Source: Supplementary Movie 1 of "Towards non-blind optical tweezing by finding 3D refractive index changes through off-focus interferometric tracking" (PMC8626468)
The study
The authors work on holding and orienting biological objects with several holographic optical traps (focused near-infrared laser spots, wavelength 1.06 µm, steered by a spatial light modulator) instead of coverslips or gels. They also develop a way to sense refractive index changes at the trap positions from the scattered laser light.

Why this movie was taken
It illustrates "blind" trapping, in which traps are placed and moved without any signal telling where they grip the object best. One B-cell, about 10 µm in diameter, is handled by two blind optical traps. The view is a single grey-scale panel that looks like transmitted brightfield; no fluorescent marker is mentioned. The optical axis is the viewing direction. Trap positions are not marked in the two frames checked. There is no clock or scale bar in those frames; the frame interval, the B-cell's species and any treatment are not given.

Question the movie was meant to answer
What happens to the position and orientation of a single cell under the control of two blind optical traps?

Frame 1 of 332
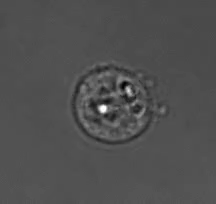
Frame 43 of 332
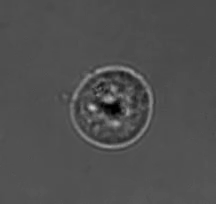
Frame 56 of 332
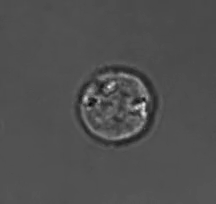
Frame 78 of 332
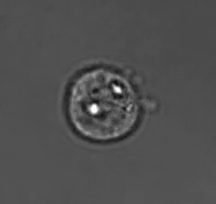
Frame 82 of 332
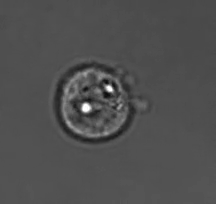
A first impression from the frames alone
The first roll looks like stick-slip: a stall with a height excursion near frame 38, then a fast catch-up, absent from the smoother second and third rolls. Frames: the dark cluster needs about 19 frames (29 to 48) to pass from the near-margin position to just beyond centre, but only about 9-11 frames in later cycles (133 to 142, 235 to 246). It then goes from that place to the opposite margin in about 8 frames (48 to 56), against about 19 later (142 to 161, 246 to 265). Near 38 the rim is dark and one side blurs, while the corresponding views at 133-142 and 237-246 keep a bright rim. The notes call the cycles regular and do not report this mismatch. Inference: a blind trap temporarily lost or changed its hold, the cell lagged and shifted axially, then was recaptured. An operator changing the trap path in the first cycle is an alternative.

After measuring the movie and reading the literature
Trapped cell slips once, then catches up
In one of three rolls a B-cell turned by two laser traps stalled for about ten frames, rolled on late, snapped back into step within about three frames, and was then seen twisted by about 30 degrees until the next turn.

What cannot be tested comes first: no trap positions are drawn or supplied for this movie, so whether the cell slipped or the traps were moved differently is inferred. The event was seen once, in one cell, in one of three rolls.

The cell's interior gives its orientation. Self-similarity puts the rolls 104-105 frames apart, so each moment of the first roll can be compared with the same moment later. Up to about frame 20 the first roll is in step and in the same orientation. The cell then moves about a micron sideways, its rim loses the bright edge seen at this phase in both later rolls, and its upper right blurs. From frame 30 to about 39 the dark cluster hardly advances, while in the later rolls it crosses the middle. It then moves on at about normal speed, roughly nine or ten frames late. Between frames 53 and 55-56 it snaps forward, overshoots by four to six frames, and returns to within a few frames of the common clock. Rolls 2 and 3 agree to about one frame over this stretch.

Matching is poor during the stall itself, so there I rely on the cluster's position.

The finding needs one correction and one addition. All three rolls have another stall, at phases 77-90, with a 2.5 micron excursion and a quick return, so the later rolls are not smooth overall. And after the event the body is twisted by about 30 degrees, in opposite senses on the far and near faces, as a rotation fixed in the body would look. The twist lasts to about frame 109 and is gone early in the next roll. It was also present at frame 1, with no slip on film, and the second roll began twisted without slipping. Twist and slip are therefore associated once, not shown to be cause and effect.

A temporary loss of hold under a continuing trap path is the best reading, about 70%, because the lost phase is nearly repaid. A changed trap path remains at about 20%; in Movie 3 two of five bursts of motion do coincide with trap steps. Height is inferred from focus.

The paper states that blind traps often slip off, and its reviewers' file says that foci slip repetitively on the Movie 3 cluster. Movie 1 is offered only as an example of achievable rotation. Figures 1 and 2 do not show this cell. Outside it, the nearest paper I read reports uncontrolled spin of two-trap particles. What remains is a measured single case of a known kind.

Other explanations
1. Operator or script changed the trap path in roll 1 only (about 20%). For: no log; some bursts in Movie 3 go with trap steps; a sideways or focus move could be deliberate and could also twist the cell. Against: phase returns to the same clock, which a simple pause would not do.
2. Stage, focus or camera disturbance (about 4%). For: rim contrast changes. Against: defocus alone does not hold back roll phase for 20 frames or twist the cell. No fixed background reference was measured, so a stage move is untested.
3. Dropped or repeated frames (about 3%). For: frames 3-4 are duplicates. Against: all frames 29-56 differ (smallest difference 0.83), and a time-base error gives no twist.
4. Active movement of the cell (about 3%). For: live cell. Against: later images match after a rigid rotation at NCC up to about 0.9.

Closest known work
Nearest: PMC8626468 (source, opened). Same: blind traps slip on rolled cells, stated in general and for the Movie 3 cluster. Left as new: one timed slip on a single cell, with lag, snap-back and a following twist.
PMC7612066 (passages read): two-trap pitch rotation; non-birefringent particles 'can spin uncontrollably' for lack of orientational confinement. Differs: small particles, no stall and re-lock.
PMC5458125 (passages read): notes unstable motion of trapped non-spherical particles and shapes light to the index map to avoid it. Differs: no slip event in the passages read.
PMC5159804 (passages read): holographic traps re-orient bacteria. Differs: no continuous roll.
PMC4263128, PMC10762230 (listing only, not opened): fibre-based cell rotation.

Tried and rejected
Plain matching without in-plane rotation gave the lag but hid the twist. The first rotation search returned no output and was redone at half size. The first rim measure is biased in roll 3 at phases 22-35, probably by debris joining the mask; its replacement hits its fit bounds at many phases and is used only at 30-40 with the images. A roll axis tilted throughout roll 1 fits the angles fairly well (sinusoid R2 0.77); I prefer a change after frame 20 because frame 20 matches frame 124 to about 2 px, but the fit counts for the alternative. Lag at phases 77-105 is meaningless because orientation is nearly static. Movie 2 lobe tracking was too noisy; Movie 3 trap-marker tracking is crude.

